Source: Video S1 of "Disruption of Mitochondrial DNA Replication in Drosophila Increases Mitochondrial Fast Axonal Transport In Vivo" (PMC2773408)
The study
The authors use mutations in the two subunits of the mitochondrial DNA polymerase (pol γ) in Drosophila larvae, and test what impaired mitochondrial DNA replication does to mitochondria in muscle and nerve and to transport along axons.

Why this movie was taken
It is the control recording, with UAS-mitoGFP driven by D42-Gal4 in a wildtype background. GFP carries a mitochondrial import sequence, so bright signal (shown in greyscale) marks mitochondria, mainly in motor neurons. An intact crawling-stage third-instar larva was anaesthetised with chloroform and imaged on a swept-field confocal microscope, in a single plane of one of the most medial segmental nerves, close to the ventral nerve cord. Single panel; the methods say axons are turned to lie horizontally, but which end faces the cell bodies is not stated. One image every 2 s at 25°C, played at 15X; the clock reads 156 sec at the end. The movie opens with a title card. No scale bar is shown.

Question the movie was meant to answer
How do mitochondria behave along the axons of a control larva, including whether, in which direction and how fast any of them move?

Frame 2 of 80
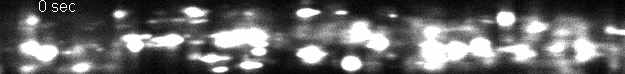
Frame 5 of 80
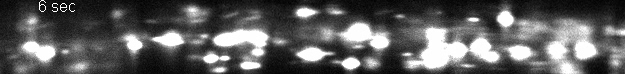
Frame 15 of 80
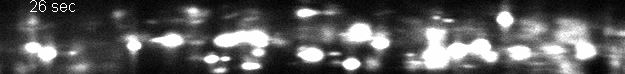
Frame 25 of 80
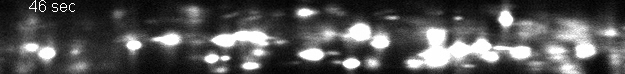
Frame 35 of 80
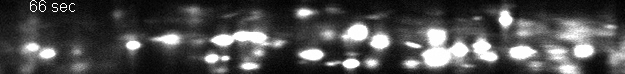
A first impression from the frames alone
A small mitochondrion may halt for about 100 s and then resume in its original direction. Frames: a small spot creeps right until about 12-16 s, then stays at nearly one place as a spot that later blurs. At about 122-126 s a dim spot appears just to the right of that place and creeps right, pauses at 136-142 s and moves on to reach the next parked body by the end. The notes treat the early stopper and the late creeper separately; their positions suggest one organelle. Inference: if so, a halt several times longer than the others (up to about 22 s) still ended in the same direction, so an organelle that looks docked could keep its direction, and the parked pool may be underestimated as a source of movers. Alternative: a different dim organelle entered or came into focus beside the old spot.

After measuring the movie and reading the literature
Parked mitochondrion vanishes as another passes
In one event in a fly larval nerve, a small mitochondrion that looked as if it halted for about 100 s and restarted was really two mitochondria: a second one came from behind and met it, and only one moving spot was visible afterwards, which may mean the parked one was collected or may only mean it dropped out of focus.

First, what did not hold. The proposed 100-s halt and self-restart is not supported, and my own replacement, that a passing mitochondrion collected the parked one, rests on one event and failed its intensity test.

The early spot is real. It shifts right until 12 s, rests at 70-75 px until 64 s, steps 8 px right at 66-72 s, and rests at 82-83 px while dimming. So there are two halts of about 50 s with a same-direction step between them.

The late creeper is a different organelle. It comes out from the left-most parked pair at 106-108 s and is tracked at 67, 71 and 77 px while the old spot still sits at 83. That meets the first reader's own refutation criterion. The spots overlap at 118 s; one then moves right, pauses at 97-98 px during 134-142 s and moves on.

What happened to the parked one? Its site drops to background (21.8 to -4.0), while one other parked spot that was crossed kept its signal (14.3 to 17.4). In the same time window it is the only one of 72 persistent spots to be lost; other windows lose 0-6%. Timing therefore favours a link with the passage. Collection by fusion or tandem travel is my leading reading, at about 45%. Brightness does not confirm it: one fit gave a departing body equal to the sum, a second fit did not, and a model-free total fell. Haze around the spot fell at the same time, as expected if the spot left focus, and the spot had already been dimming. Dim neighbours in adjacent rows complicate the scene.

Seen: two spots, one meeting, one spot afterwards. Untested: same axon, fusion, cause. Nothing general about docked mitochondria follows. S2 is too crowded to test it; S3 and S4 show vesicles.

The source paper reports flux, velocity, density and organelles docked throughout; I found no individual restarts or encounters in the passages read. Nearest known work is PMC4705540, which documents fusion between moving and stationary mitochondria in these nerves. Direction persistence after pauses is known in zebrafish. Only departure of the parked organelle with the passer could be new. It would need a photoactivated parked mitochondrion in a single labelled axon, imaged in a z-stack. Longer halts that end in continued travel do occur elsewhere in S1, for example about 28 s near x=568, but such pausing is ordinary. Interest is low.

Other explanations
1) First reader's claim, one organelle halting about 100 s and restarting unaided: the moving trace starts left of the spot while the spot is still visible. An exchange variant (arriver docks, old one leaves) needs something left at x=83, and nothing is. About 5%. 2) Coincidence: the mover passes in another lane or axon while the dim parked spot fades or leaves focus. For: prior dimming, fall of surrounding haze, falling total, second fit, and parked spots do vanish elsewhere at 0-6% per window (those losses were not each checked for a passer). Against: abruptness and timing. About 35%. 3) The old spot left in a hidden adjacent lane: dim neighbours move in rows 38-44 and 56-61, but are traceable before the meeting. About 15%.

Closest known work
PMC4705540 (opened) is nearest: Drosophila larval segmental nerves; 27 of 35 fusion/fission events were between stationary and moving mitochondria; 23 recovery events, 6 fusion and 17 combined fusion-fission. Same: encounters of moving and parked mitochondria with fusion. Different: the passages I read do not say whether the parked organelle leaves with the mover; that is all that could be new here, and it is unproven. PMC6579510 (opened): zebrafish axons; after pauses mitochondria mostly keep direction, which covers the first reader's direction-memory idea at shorter pauses. PMC8216566 (opened): model of exchange between parked and moving pools by restart or transient fusion. PMC4798454 (opened): abstract; about 1 in 14 contacts fuses in cultured neurons.

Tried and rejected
Single 100-s halt with self-restart: rejected. Drift, saturation, gradual bleaching as sole cause of the loss: rejected, but a local focus change is not excluded, because nearby haze also fell. My earlier statement that neighbours show no such step was too strong and is withdrawn. Intensity conservation as proof of merger: dropped. First base-rate screen: void, failed its positive control; repeated in a check. Single-mover photometry on two other S1 movers fluctuated two-fold or more, partly from neighbouring bodies, so intensity cannot identify a merger here. Other long halts ending in departure in S1: an object near x=332 for about 60 s (arrival not seen) and one near x=568 at about 80-108 s that arrived from the right and left leftward; so halts above the quoted 22 s occur elsewhere. No second clear collection event found in S1 or S2 screens.

